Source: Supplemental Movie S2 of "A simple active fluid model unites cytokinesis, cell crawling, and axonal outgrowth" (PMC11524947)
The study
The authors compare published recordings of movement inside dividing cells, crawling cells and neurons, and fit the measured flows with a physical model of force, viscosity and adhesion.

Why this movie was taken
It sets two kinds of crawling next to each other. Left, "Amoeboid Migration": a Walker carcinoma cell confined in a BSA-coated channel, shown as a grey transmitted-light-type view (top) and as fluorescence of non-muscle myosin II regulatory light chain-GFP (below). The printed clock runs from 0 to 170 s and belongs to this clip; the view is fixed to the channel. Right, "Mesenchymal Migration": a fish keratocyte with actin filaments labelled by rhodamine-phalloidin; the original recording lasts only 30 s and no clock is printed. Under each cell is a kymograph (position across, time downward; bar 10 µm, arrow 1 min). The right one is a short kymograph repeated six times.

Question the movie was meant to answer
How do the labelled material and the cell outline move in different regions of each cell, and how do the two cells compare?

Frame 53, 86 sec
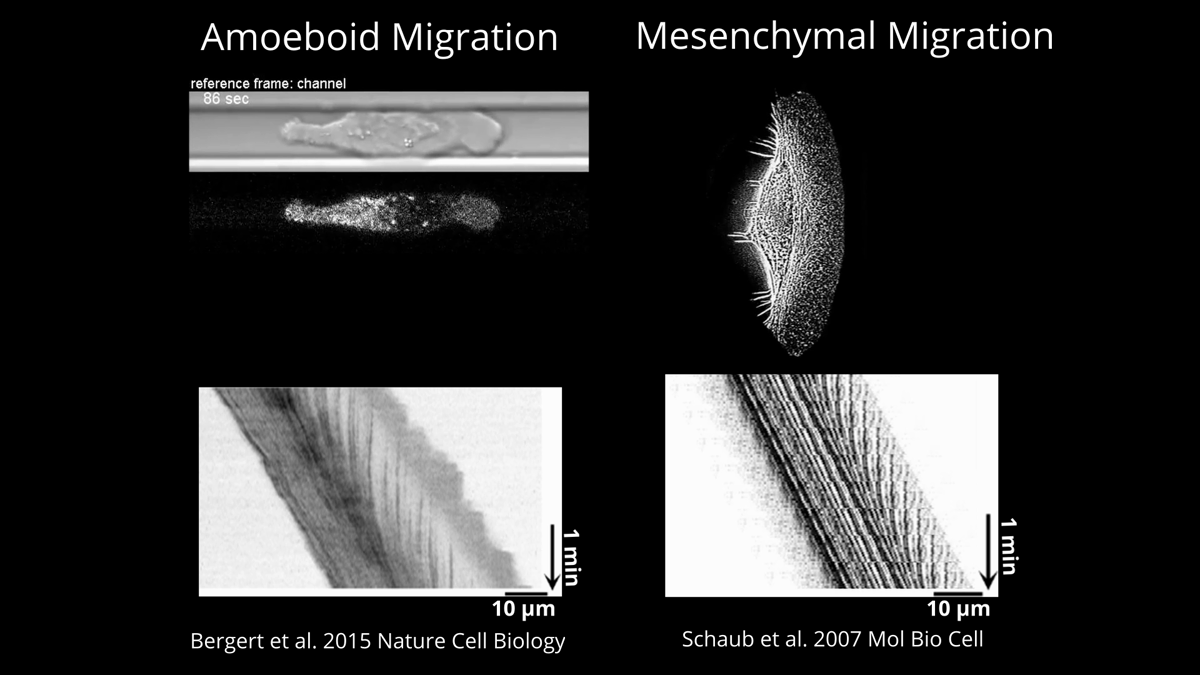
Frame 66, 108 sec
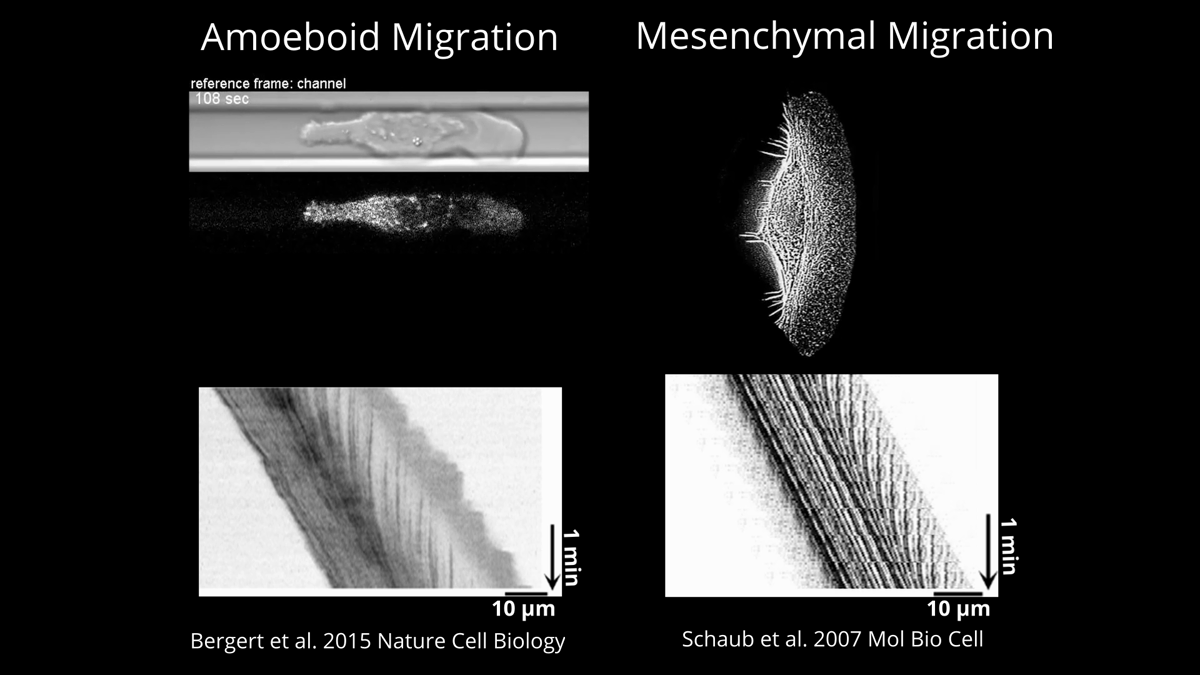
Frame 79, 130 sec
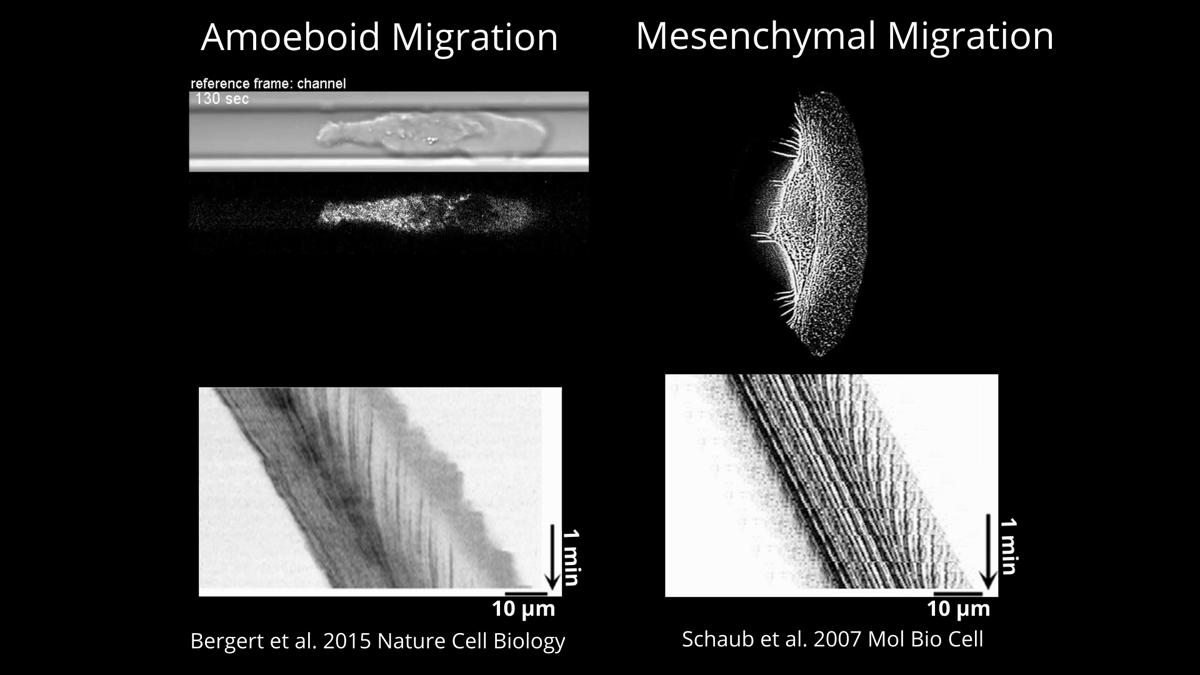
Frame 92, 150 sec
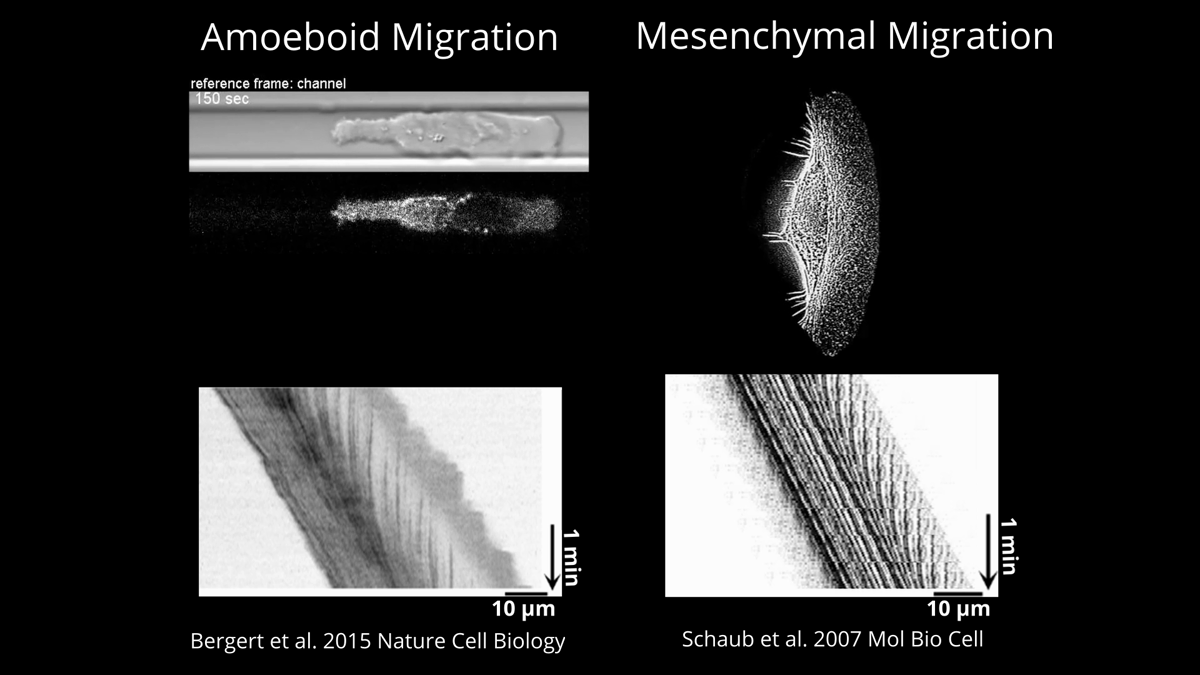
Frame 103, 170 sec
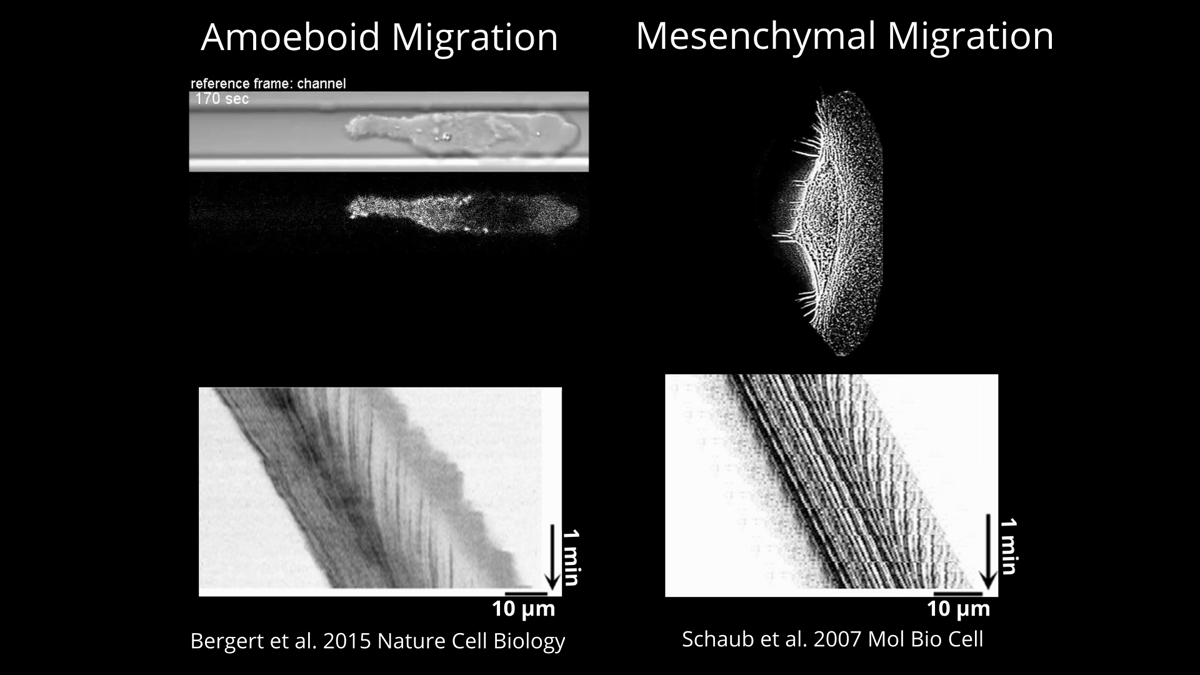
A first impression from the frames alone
A myosin-poor compartment enlarges and darkens behind the clear cap and is outlined by peripheral foci. Frames: a small sparse zone early in the movie becomes a broad dark gap by about 130-150 sec. Bright puncta lie along its sides, and it overlies the front of the granule-filled cytoplasm. The front haze starts abruptly ahead of it. Inference: a nucleus or packed organelles exclude myosin and may be carried forward against the cap. A tight plug could separate a granule-free front fluid from the rear, comparable in idea to the nuclear piston described in some confined cells (established elsewhere, not shown here). The growth over time is unexplained: it could be the organelle rising into focus, its forward movement, or loss of cortical myosin above it.

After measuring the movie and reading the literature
Dark myosin gap opens ahead of fixed spots
In the one crawling cancer cell filmed, a dark myosin-poor patch grows because myosin spots stay fixed to the channel while the front of the cell moves on and no new spots appear in the middle, but whether the spots are truly missing or only out of the imaged plane, and whether the nucleus is involved, was not tested.

The cause of this gap cannot be settled from the movie: it would need a z-stack, a nuclear label and an exchange measurement, and there is one cell with no replicate.

The pattern itself is sound. Relative to the front haze the gap darkens from about 0.44 to 0.19 and ends about 65 px wide, while haze and total signal stay steady. Two details differ from the reader's account. A dark zone crossed by foci adjoins the haze from the first frame, and two ovals are present at 100-126 s.

What makes it widen is visible. The foci are almost fixed to the channel. From about 100 s a curved line of foci near x 450 forms the rear border, which stays at 451-455 from 112 to 152 s while the haze border runs from 482 to 517. Before 90 s, 7 of 22 newly appearing foci were central; afterwards 1 of 19, and that one sat on the line, so 0 of 19 arose in the gap's centre. Foci at the sides keep appearing, which gives the outlined look.

Why no central foci? I first read this as a whole-cell shift of the optical section, because myosin behind the gap seemed to become hollow. That measure was confounded: its zone drifted into the widening gap. Tied to the cell rear, the effect shrinks to 0.98-1.36 in mid-cell and vanishes near the rear. A central focus at x 450 also stays visible to at least 136 s beside the empty gap. A global shift is therefore unlikely.

A local one remains the leading inference (about 45%): the front part leaves the imaged wall, so the section cuts its sides and interior. A bright rim appears at the front only from about 100 s, and a cap granule comes into view at about 146 s. Contrast of the wall and granular body shows no steady defocus, and the rim may be shape alone. A true lack of new central foci is close behind (about 35%).

A nucleus or packed organelles may be the dark content, since the front border follows the granular body, but nothing labels a nucleus, and the largest granule cluster moves slower than the cell (0.52 against 0.78 px/s). A sealing plug has no support; a granule lies ahead of the mass.

The paper's kymographs contain the pale stripe unmarked; the passages read do not discuss it. The nearest opened paper, PMC12019219, reports rear myosin and retrograde flow in the same cell type. What is left as new is small and rests on one cell.

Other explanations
1. True absence of new central cortical foci ahead of the line (about 35%). For: 0 of 19 late births inside the gap centre, with the neighbouring central focus still in view. Against: the light between foci also falls, and the imaged depth is unknown.
2. Nucleus or organelle mass moving forward or swelling as the main cause (about 15%; it may also be what makes the interior dark under either cause above). For: the front border follows the granular-body front and moves faster than the rear (0.95 against 0.78 px/s). Against: the largest granule cluster moves slower, 0.52 px/s; a dark zone is present from time zero; there is no nuclear label.
3. Tight plug or piston (under 5%). For: sharp haze border. Against: a granule lies in the cap ahead of the body from about 146 s, though its passage was not seen; no pressure or exchange measurement.
4. Whole-cell focus drift (about 5%, lowered). Against: no change near the rear after re-anchoring and the persistent central focus.
5. Bleaching, saturation, duplicates, display scaling: rejected.

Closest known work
Nearest opened: PMC12019219 (passages only): Walker cells with myosin-GFP in channels, rear myosin accumulation and retrograde flow. Same: cell type, label, confinement, flow. Left over here: a gap opening between fixed foci and front haze with no new central foci, in one cell and with cause unknown.
PMC4328143 (opened): zebrafish stable-bleb cells, sparse actomyosin in the front and dense rear. Differs: fast continuous flow, no such gap in the passages read.
PMC12867410 (review, opened): nuclear piston idea, citing Petrie 2014 and 2017. Same: idea only.
PMC5223602, PMC5248932, PMC7793582 (piston papers): not available to open, unchecked.
Bergert 2015, the original: not found in the open collection; it could already describe the plane or the gap.

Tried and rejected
Whole-cell change of optical depth: first favoured from edge/centre ratios tied to the haze; lowered after re-anchoring to the rear and dense front (dense front -35 to -10 px: only 1.03 to 1.21; haze control 0.92 to 1.02) and after the persistent central focus. Bleaching and scaling: rejected. Wall sharpness and texture: no steady trend. Early automatic rear edges failed and a stricter threshold was used. Scale bar not recovered from pixels. PMC5230770 was a wrong guess. Limits: track linking allows 4 px and may join neighbouring foci in crowded places; only 13 central tracks were found in all.

